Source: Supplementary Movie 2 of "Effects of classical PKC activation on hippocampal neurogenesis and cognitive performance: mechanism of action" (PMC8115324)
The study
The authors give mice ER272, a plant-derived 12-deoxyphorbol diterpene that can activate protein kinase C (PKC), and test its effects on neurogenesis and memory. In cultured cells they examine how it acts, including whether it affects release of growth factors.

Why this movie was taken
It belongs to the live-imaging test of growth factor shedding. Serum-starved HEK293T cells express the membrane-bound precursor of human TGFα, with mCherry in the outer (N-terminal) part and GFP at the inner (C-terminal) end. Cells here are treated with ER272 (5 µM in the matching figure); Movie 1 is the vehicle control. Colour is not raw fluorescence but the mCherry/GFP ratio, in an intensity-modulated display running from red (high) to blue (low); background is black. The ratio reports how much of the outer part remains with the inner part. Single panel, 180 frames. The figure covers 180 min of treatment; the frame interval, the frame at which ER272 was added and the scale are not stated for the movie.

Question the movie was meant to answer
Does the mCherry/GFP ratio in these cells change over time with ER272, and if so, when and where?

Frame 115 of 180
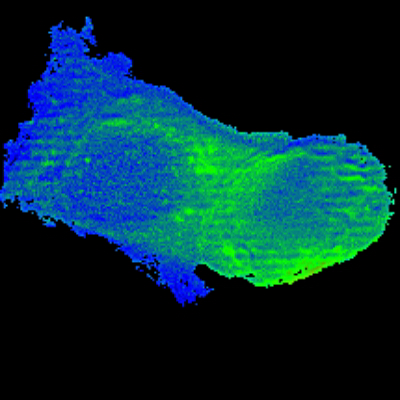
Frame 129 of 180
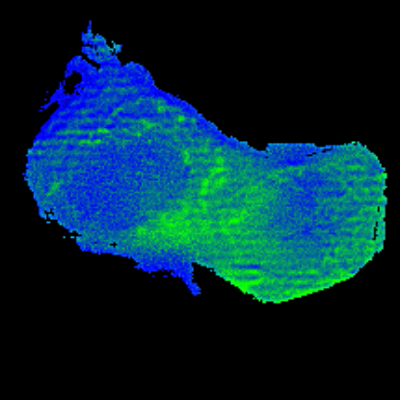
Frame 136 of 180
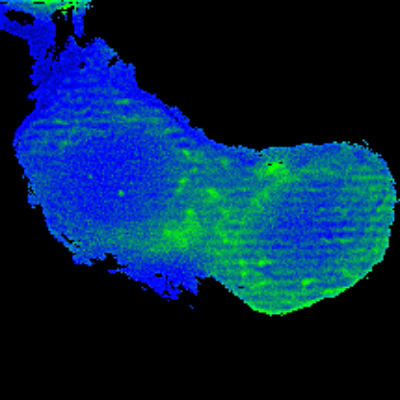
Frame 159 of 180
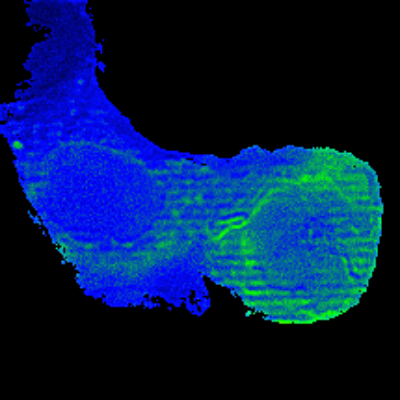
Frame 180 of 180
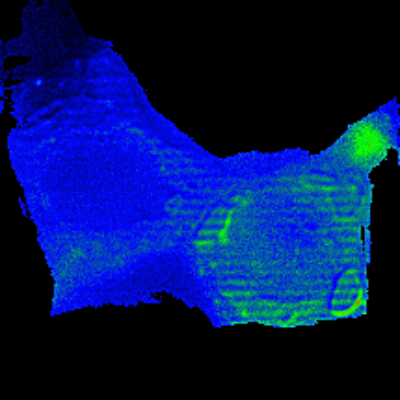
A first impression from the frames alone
An outer-domain-rich mass seems to gather at the lower cell's margin, shift to its corner and end up in a new process at a ratio close to the movie's starting level. Seen: a rich patch is diffuse along the upper margin at frame 159, compact at 164, at the outer corner by 169, at the corner with rich fragments just beyond by 174, and a large rich mass sits in the joined process at 180. My notes treated these as separate events. The final mass looks about as outer-domain-rich as the cells did at frame 1, although both main cells have lost most of their signal. Inference: the lower cell may be moving a store of uncut proTGFα into a protrusion, or a new cell that responded little has arrived and fused visually with the corner. Either reading means some precursor escapes cleavage after a long time in the drug. A thick, rounded structure could also hold mostly internal precursor.

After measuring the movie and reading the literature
Late mCherry-rich blob at one cell's corner
In one event in one movie, a rounded blob about 6 µm wide at a cell's corner ends the three-hour drug treatment with a red/green ratio like the whole cells had at the start, but ratio colours alone cannot show what it is or which cell owns it.

The deciding tests cannot be run: there are no separate channels, depth data, markers or uncropped field. What follows rests on 1 event in 1 movie.

Two cells carrying a TGFα reporter lose most of their mCherry/GFP ratio over about three hours in ER272. The first reader saw a high-ratio patch gather on the lower cell's upper edge, shift to its corner and end in a process at the starting ratio.

The end point is real. On a hue index both cells start at 0.52; at frame 180 the lower cell is at 0.12, the upper near 0 and the corner mass at 0.51. The mass held 0.51-0.53 in 6 of 6 frames measured from 172. It is about 6 µm wide. Channel offset alone does not explain it: top rims read low in 9 of 9 movie-thirds, and the right-rim bias is only +0.05.

The journey is not shown. The patch moves away from the corner at 161-165 and falls below threshold in 4 of 4 frames at 166-169 before a corner focus rises. A dim link remains, and the signal also dipped at 157 and 159-160, so the break is not proof either. Another blob crossed the same margin at 85-94 and vanished.

Ownership is open. The focus is first seen at the lower cell's corner, and an outside, bluer piece touches the frame edge from 173, joining at 176. Against the lower cell as owner, the mass is detached from it in the mask at 174-175, and an outside fragment was already at that edge at 146. I put a raised structure of the lower cell at 40% and a neighbour at 27%.

A starting-level ratio does not prove precursor that escaped cleavage. Shedding under PMA is at the surface, so internal protein may stay whole; inner masses in Movie 4 stay rich under ER272, though with NRG1. A sister probe gives mCherry-only spots by GFP quenching. The NRG1 vehicle movie develops large over-range masses, so rich masses as a class are not confined to ER272. Dim wide-field edges add doubt. None of these causes was tested here, and 0 of 3 other movies repeat the sequence.

Fig. 5B prints the corner patch at 180 min unmarked; the passages I read analyse whole-cell averages. Supplementary Figures 1-8 were not supplied. Raw channels from the full field at 140-180, plus a pH-resistant tag or bafilomycin, would settle owner and content.

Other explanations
1) Part of a neighbouring cell, overlapping or off-focus, with less cleavage: about 27%. For: outside object from 173 and a fragment at 146; mass detached from the lower cell at 174-175; very bright structure at the right edge in the time 0 merged panel; another off-frame cell with richer signal at the top at 130-138 (s about 0.48, median 0.14). Against: focus first visible at the lower cell's corner; incoming piece bluer than the mass.
2) mCherry-rich acidic compartments or debris with quenched GFP: about 16%. For: sister NRG1 probe in HEK293T has mCherry-only dots lost with bafilomycin A1; over-range masses without the drug in Movie 3. Against: this mass only reaches the starting ratio. No pH test possible.
3) Ratio or focus artefact in a dim edge region: about 12%. For: wide-field optics and plain background subtraction, known edge errors, fragmented mask, falling texture, slight positive right-rim bias. Against: nine frames, 32 px wide, far larger than the rim bias.
4) One store of uncut proTGFα carried along the margin into a protrusion: about 5%. For: dim kymograph link. Against: wrong direction at 161-165, sub-threshold at 166-169, process includes an outside object.

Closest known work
Nearest: PMC4929465 (passages opened): mCherry-NRG1-GFP in HEK293T with PMA, 1 min frames. Same: reporter design, cells, subcellular ratio differences, mCherry-rich internal dots explained by endocytosis and GFP quenching. Differs: NRG1 and PMA; protrusions lost ratio fastest, opposite to a rich mass near a process. Left as new: only one late, corner-placed mass at the starting ratio with TGFα and ER272, cause untested.
PMC5059621 (passages opened): PMA-stimulated ADAM17 shedding only at the surface; most mature ADAM17 internal and depleted within hours. Could explain leftover uncut substrate. Differs: no TGFα ratio imaging in the passages read.
PMC8418531 (passages opened): ratio artefacts at thin dim edges; other biosensors.
PMC5575509 (abstract opening only): PKC-activating promoters and filopodia; not a match for the mass.

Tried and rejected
Static channel misregistration as the sole cause: rejected; top rims are biased low in 9 of 9 movie-thirds and the right-rim bias is only +0.05. Simple entry of the mass from outside: not supported by order of appearance, but not excluded because the mask hides dim parts and a fragment was there at 146. Automated margin-patch count: not informative; 104 of 180 frames flagged in Movie 2, many on the lower edge, and 176 of 180 in the TGFα vehicle. Detached fragments generally rich: rejected, left-side fragments have median excess -0.19 (267 fragments). Brightness from colour: not recoverable in any useful way, so dimness is judged from the mask only.

